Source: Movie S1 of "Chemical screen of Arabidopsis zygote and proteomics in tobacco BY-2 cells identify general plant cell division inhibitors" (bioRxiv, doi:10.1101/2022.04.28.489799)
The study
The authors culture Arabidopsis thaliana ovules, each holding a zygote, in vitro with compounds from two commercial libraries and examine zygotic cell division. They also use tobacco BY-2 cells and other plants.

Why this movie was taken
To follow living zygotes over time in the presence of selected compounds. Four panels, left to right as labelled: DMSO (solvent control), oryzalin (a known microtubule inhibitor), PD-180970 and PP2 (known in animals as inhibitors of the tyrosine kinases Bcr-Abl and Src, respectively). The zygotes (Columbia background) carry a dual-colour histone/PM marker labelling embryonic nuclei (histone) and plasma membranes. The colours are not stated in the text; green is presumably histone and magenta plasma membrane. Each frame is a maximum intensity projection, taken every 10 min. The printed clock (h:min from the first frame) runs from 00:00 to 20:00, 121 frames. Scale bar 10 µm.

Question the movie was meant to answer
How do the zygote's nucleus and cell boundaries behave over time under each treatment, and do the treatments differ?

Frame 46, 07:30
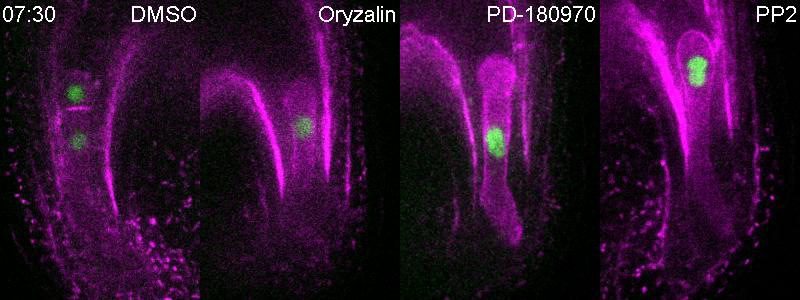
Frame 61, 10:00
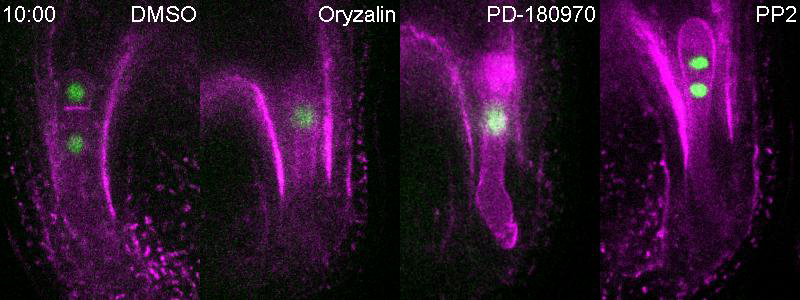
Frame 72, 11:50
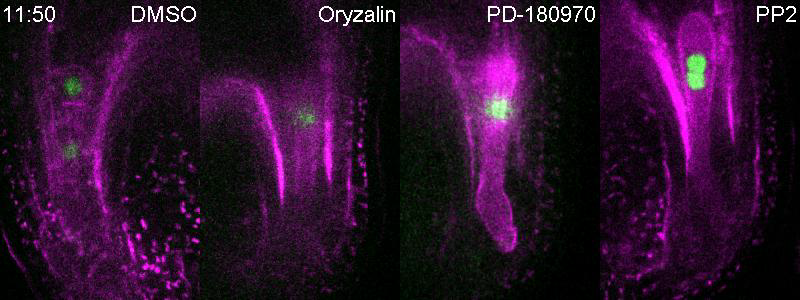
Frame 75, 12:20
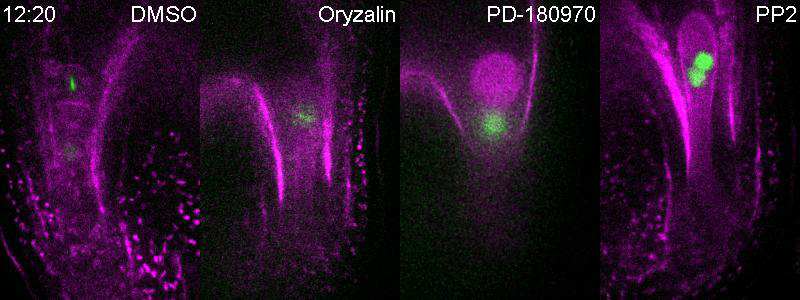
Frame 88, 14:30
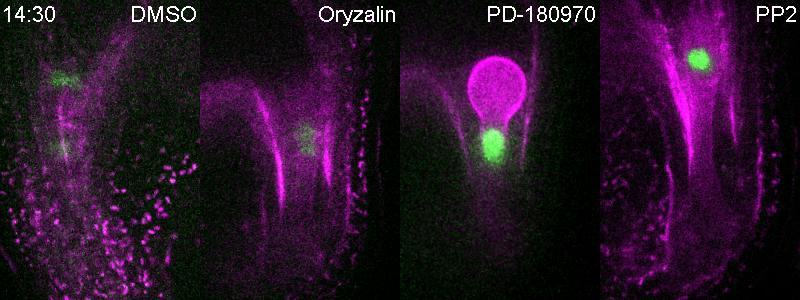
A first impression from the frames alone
The second mitosis keeps the zygotic axis when no wall was made, whereas the DMSO apical cell turns its axis by 90 degrees. Seen: the PP2 zygote's second plate (09:40) is transverse, like its first. The DMSO apical cell's plate (12:20) lies parallel to the embryo axis and its sets separate sideways. Both are the second cycle, nine to ten hours after the first. Inference: the switch in division plane is not set by cycle number alone. It seems to need the first wall, either through the short geometry of the apical cell or through apical fate established after division.

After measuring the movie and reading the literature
Undivided plant zygote repeats its lengthwise chromosome separation
In the one drug-treated Arabidopsis zygote filmed, which built no wall, two nuclei came together on one crosswise plate and separated lengthwise a second time, while in the one control embryo the walled-off top cell separated its chromosomes sideways; the cause was not tested, and the contrast is what earlier work would lead one to expect.

What could not be tested comes first. The claim that the division plane needs the first wall before it can turn calls for many PP2 zygotes, cytokinesis mutants, fate reporters and 3D cell shape. The files offer one PP2 zygote and one DMSO embryo.

Within those two cells the description holds. The Arabidopsis zygote divides crosswise; the apical cell then divides lengthwise, a turn of 90°. In PP2 (1 of 1) the first plate lies at about 89° to vertical. About nine hours later two separate nuclei, in file, come together on one plate at 81-82°, and the sets part at about 1° from vertical over three frames. In DMSO (1 of 1) the first division has the same axis, but the apical cell's plate lies at 5-7° and its sets part sideways at 83-87°. No frames are repeated, and sets 7-13 µm apart in the image plane are far above noise.

Two points were left out by the first reader. The PP2 cell enters its second mitosis with two nuclei already in file; the plate is 9.7 µm long against 6.5 µm at the first division. Nuclear alignment is thus one more untested cause beside wall, shape and fate. And cycle number alone was already known not to set the turn: suspensor divisions are always horizontal.

The measurements do not settle the cause. The DMSO apical cell is about 15 µm tall, but its width could be anything from 12 to 17 µm, so a broad, short shape is not shown. Nuclear alignment is not rigid either: later the PP2 nuclei tilt by 20-35° and lie almost crosswise in one frame. The DMSO basal cell was not seen to divide before its signal was lost.

A geometric rule predicts the lengthwise plane of the normal apical cell. After apical-cell ablation the basal cell divides horizontally first, and only its upper daughter vertically. From these I infer that a long undivided cell with its nuclei in file keeps the axis, about 60% likely.

No other movie opened shows a second mitosis (0 in 3). Fig. 1G prints the 09:40 plate with an arrowhead, Fig. 1D stops before the DMSO apical division, and the passages read do not discuss the axis. What is left as new is a single live record of an expected kind.

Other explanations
1. Missing apical fate: without a wall no apical identity forms and the cell behaves as a zygote or basal cell. For: suspensor divisions are always horizontal. Against: nothing in the movie; no reporter. About 20%.
2. PP2 affects spindle orientation directly. Against: the first PP2 spindle has the normal axis, and the paper reports only phragmoplasts lost in PP2 zygotes, at the first division. For: the paper leaves effects on class I Kinesin-12 (plate orientation, spindle assembly) open. About 10%.
3. Chance in a cell whose second axis would vary between zygotes. Cannot be excluded with one cell. About 10%.
4. Projection or drift. Against: both plates are seen edge-on and sets part by 7-13 µm in the image plane. Under 3%.
Within the main account, inherited nuclear alignment alone (not shape) is about 20%; for: nuclei in file at frames 54-58; against: their later free turning shows that alignment is not fixed.

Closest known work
Nearest: PMC5845063 (opened in passages), review reporting Gooh et al. 2015 (original not opened): a basal cell left alone divides horizontally first, its upper daughter then vertically; suspensor divisions are always horizontal. Same: crosswise division precedes the turn. Different: ablation with normal walls, not blocked cytokinesis. PMC6386405 (opened in passages): geometry predicts planes from the apical cell on; no undivided zygote. PMC4712874 (opened in passages): multinucleate cytokinesis mutants, and knolle keule embryos growing as a syncytium; no spindle axis found in the passages read. PMC9971157 (opened in passages): published version of this study. PMC4807781 (opened, no match). Left as new: one live record of a wall-less zygote bringing two nuclei to one plate and repeating the axis, itself already printed in part in Fig. 1G.

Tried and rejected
Repeated or spliced frames (none). Threshold-dependent angles (PP2 and DMSO apical plates stable over five thresholds; the small DMSO first plate varies between 80° and 90°). Basal-cell second division in DMSO as internal control (not reached before signal loss). Third PP2 mitosis (not seen before blur). Second mitosis in moss PP2 (none; the same detection found first spindles). Cell shape as a measured cause (DMSO outline too faint). Searches for binucleate plant mitosis or syncytial embryos (no direct match).

